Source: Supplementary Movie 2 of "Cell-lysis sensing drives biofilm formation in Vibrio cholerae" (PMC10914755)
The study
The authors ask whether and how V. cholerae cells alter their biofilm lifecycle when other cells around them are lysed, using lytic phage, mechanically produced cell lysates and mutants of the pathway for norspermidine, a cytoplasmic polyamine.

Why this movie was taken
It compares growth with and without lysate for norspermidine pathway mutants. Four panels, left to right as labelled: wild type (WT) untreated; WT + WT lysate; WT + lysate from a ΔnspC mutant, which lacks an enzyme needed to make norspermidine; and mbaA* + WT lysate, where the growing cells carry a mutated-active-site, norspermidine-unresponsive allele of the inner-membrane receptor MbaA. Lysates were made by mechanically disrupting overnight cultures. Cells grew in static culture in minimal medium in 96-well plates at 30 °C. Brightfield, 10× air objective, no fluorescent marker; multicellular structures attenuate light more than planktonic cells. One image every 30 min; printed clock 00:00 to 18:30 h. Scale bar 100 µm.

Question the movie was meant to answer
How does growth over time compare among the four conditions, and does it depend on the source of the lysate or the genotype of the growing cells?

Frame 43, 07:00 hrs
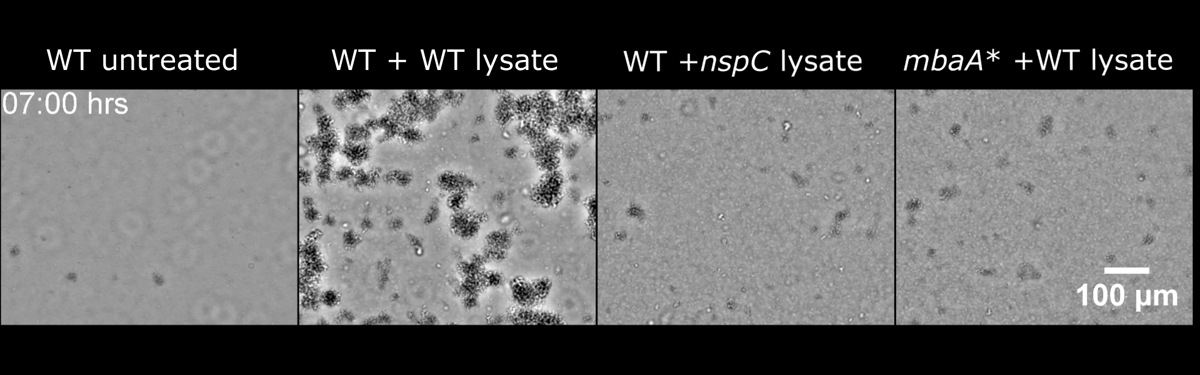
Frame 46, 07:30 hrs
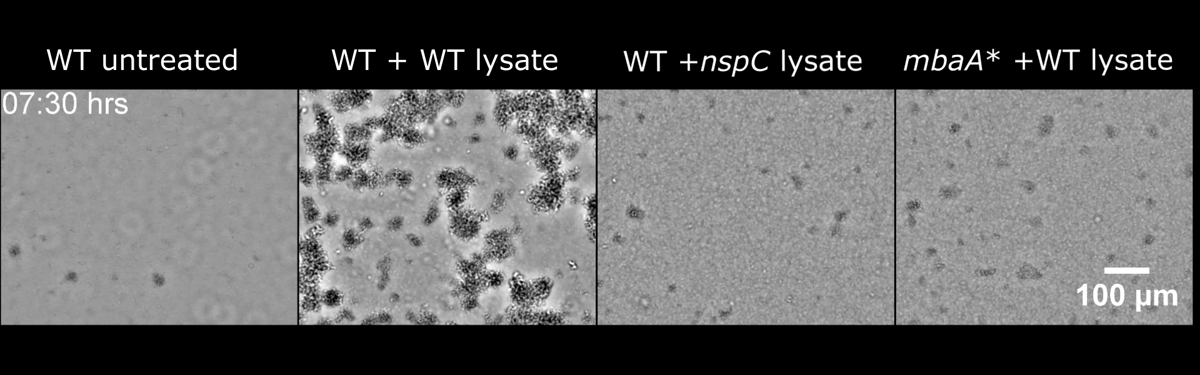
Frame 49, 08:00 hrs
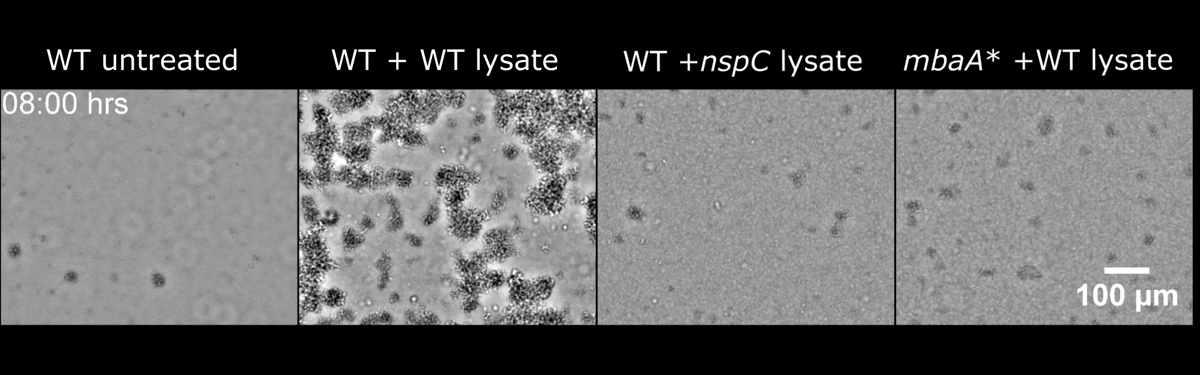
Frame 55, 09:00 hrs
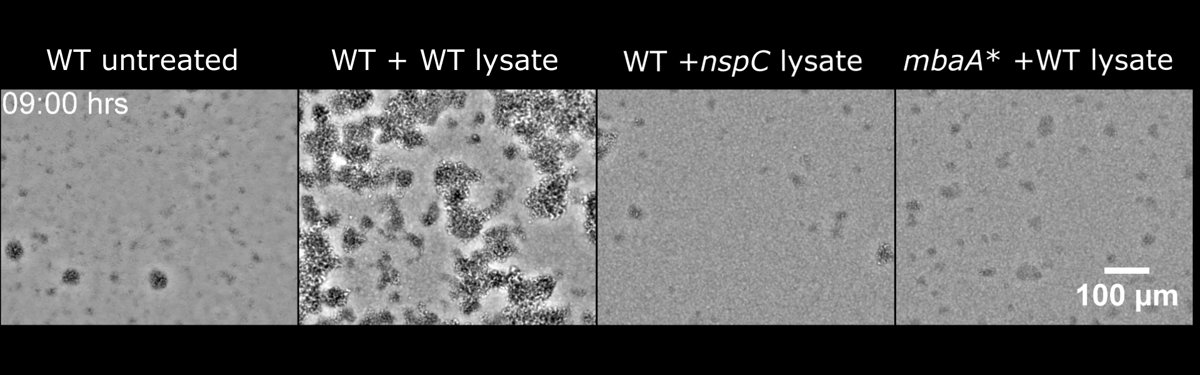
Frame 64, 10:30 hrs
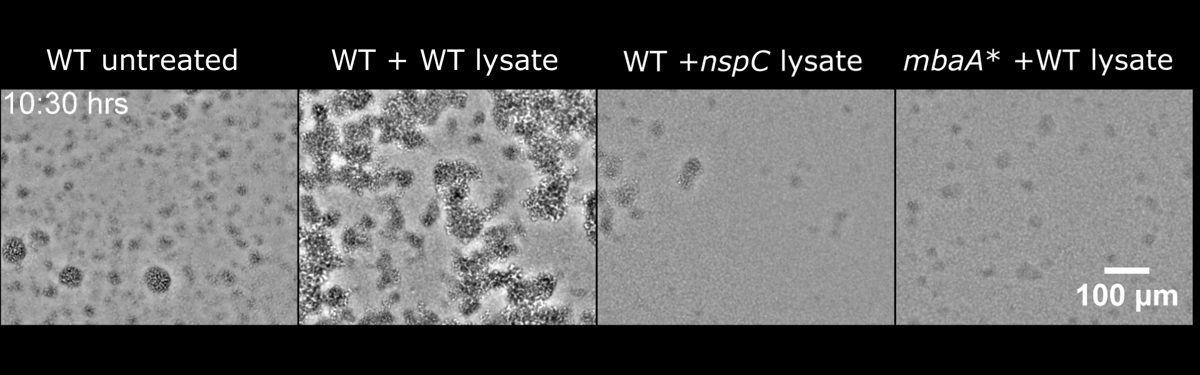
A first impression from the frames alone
Lysate without usable norspermidine signalling gives less late biofilm than no lysate. Seen: from about 09:30 untreated cells carry many settled clusters, while the two lysate wells lacking either norspermidine or a responsive MbaA hold few, fading clumps and never form a comparable wave. Inference: lysate may carry a second, opposing influence that norspermidine normally overrides, for example nutrients that speed planktonic growth, carried-over autoinducers, or other polyamines such as spermidine. Established knowledge: spermidine signals through NspS-MbaA in the direction opposite to norspermidine, although this would not readily explain mbaA*. The lysate could therefore be a mixed signal whose outcome depends on norspermidine. Absence of an untreated mbaA* well limits the claim for that strain.

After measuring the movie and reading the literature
Kin lysate shifts cholera biofilm earlier without norspermidine
When cholera bacteria cannot use norspermidine from dead kin, both wells filmed have less biofilm late on than untreated cells, but the paper's replicate curves show the biofilm phase coming about three hours earlier in both cases and a clearly lower average peak in only one.

What is missing comes first. The movie has one well per condition and no untreated mbaA* well. Cell density was not measured and the lysate was not fractionated. The cause of what follows is untested.

V. cholerae builds a temporary biofilm in these wells, then disperses. The first reader saw that late in the movie untreated cells carry many clusters while the two wells in which lysate norspermidine is absent or cannot be sensed are nearly bare. That is real in 2 of 2 such wells. At 11 h clumps cover 26% of the untreated field, against 2% with ΔnspC lysate and 6% for mbaA*. It holds in 12 of 12 threshold settings and in all quarters of the fields.

The late window catches these wells at a different stage. At 6.5 h the order is reversed: 1.4% untreated, 6.0% and 9.1% in the lysate wells. Clumps appear 1.0-1.5 h earlier with ΔnspC lysate and 2.5-3 h earlier in mbaA*; fine texture between clumps rises about 3 h earlier in both.

The paper's replicate curves are the stronger evidence. In 2 of 2 (Fig. 2B, 2D) the lysate curve comes about 3-4 h early. In only 1 of 2 is the mean peak clearly lower: mbaA*, about 0.58 against 1.0 for what I read as untreated mbaA*. With ΔnspC lysate it is about 0.95, with a wide band, which meets the first reader's refuting condition there. The text says mbaA* cells 'did not alter their biofilm lifecycle', which the figure does not quite support.

My leading account, at about even odds, is faster growth with earlier density-driven dispersal. Lysate slightly raised V. cholerae growth in another study. Three results go against it as a full account: the filmed peaks are only 0.17-0.38 of untreated, the ΔnspC-lysate peak falls at 10.5 h in 4 of 12 settings, and the mbaA* peak drops in replicates. For that drop, polyamines alone can reduce biofilm in mbaA mutants, perhaps non-specifically.

An opposing signal is not excluded. In Movie 4, 4 of 4 lysates without norspermidine nearly abolish biofilm; the authors report this, exclude spermidine and propose an unknown signal. Whether kin lysate holds it is open; the normal mean peak with ΔnspC lysate argues that it is weak or absent.

Verdict: the pixels are right, but 'less late biofilm' is largely 'earlier biofilm'. The curves are already in the paper; only the time shift goes unremarked in the text I read.

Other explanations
1) A real opposing signal in self-lysate, overridden by norspermidine (about 25% as main cause). For: spermidine-less E. coli speE and 3 other foreign lysates repress biofilm by an unknown signal; the mbaA* peak is lowered; the filmed ΔnspC-lysate well is low. Against: ΔnspC lysate does not lower the replicate mean peak; peak vpsL-lux with 20% ΔnspC lysate and no norspermidine looks close to untreated, by eye across two separate plots. 
2) Spermidine through NspS-MbaA (under 5%). Against: mbaA* has lost most polyamine signalling; speE lysate still represses; the supplement says V. cholerae meets spermidine only from outside sources. 
3) Non-specific action of polyamines on matrix (about 30% as a contributor, mbaA* only). For: 100 µM norspermidine or spermidine reduced biofilm in ΔmbaA (very modestly) and in the SGDEF* catalytic mutant. Against: dispersal timing was unchanged in ΔmbaA, so it does not give the shift; the lysate dose in this movie was not found in the text read. 
4) Carried-over autoinducers (under 10%). For: exogenous AI-2 represses biofilm and promotes dispersal (abstract). Against: lysate came from pelleted cells resuspended in fresh M9. Untested. 
5) Field choice, well-to-well spread, masking and display normalisation (about 40% as a contributor to the size of the ΔnspC-lysate deficit). For: 0.17-0.29 in the movie v a replicate mean of about 0.95 with a wide band. Against: 4 of 4 quarters and 12 of 12 settings agree, and WT + WT lysate clumps remain visible throughout.

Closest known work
Nearest: PMC10914755 (source; opened): the same data with replicates, plus repression by foreign lysates. What is left: in the text I read it does not comment on the ~3 h advance or the lower mbaA* peak. 
PMC8079147 (opened at passages): same assay; spermidine reduces biofilm and brings dispersal forward in WT; both polyamines reduce biofilm in ΔmbaA and SGDEF*, suspected non-specific for ΔmbaA. Differs: pure polyamines, no lysate, dispersal timing unchanged in ΔmbaA. 
PMC11726461 (opened at passages): lysate induces V. cholerae biofilm within 3 h and slightly raises growth rate; peptidoglycan is the signal. Differs: no separation by nspC or mbaA in the passages read. This already gives an early, norspermidine-independent lysate effect. 
PMC6872173 (opened at passages): autoinducers repress biofilm and promote dispersal at high density. No lysate in the passages read. 
PMC13196028 (search opening only): lysis raises growth of surviving E. coli; not biofilm.

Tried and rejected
Threshold choice: 12 of 12 settings keep the order. Single odd patch: 4 of 4 quarters agree. Static debris: reduced by baseline subtraction; the 00:30 debris frame in the ΔnspC panel was excluded. Ring contrast as a masking control: unusable in the ΔnspC panel, where the reference pattern is lost by 2 h. Spermidine as main cause: rejected by mbaA* and speE. 'mbaA* is inherently poor at biofilm': rejected only if Fig. 2D's black curve is untreated mbaA*, as I read it. 'ΔnspC lysate gives a lower peak' as a general claim: not supported by the replicate mean in Fig. 2B. Pure time shift as a full account: rejected by the mbaA* peak and by the low filmed peaks. Texture as a growth measure: not validated; in WT + WT lysate it rises later than in the other lysate wells, so it depends on where cells are, not only on number.

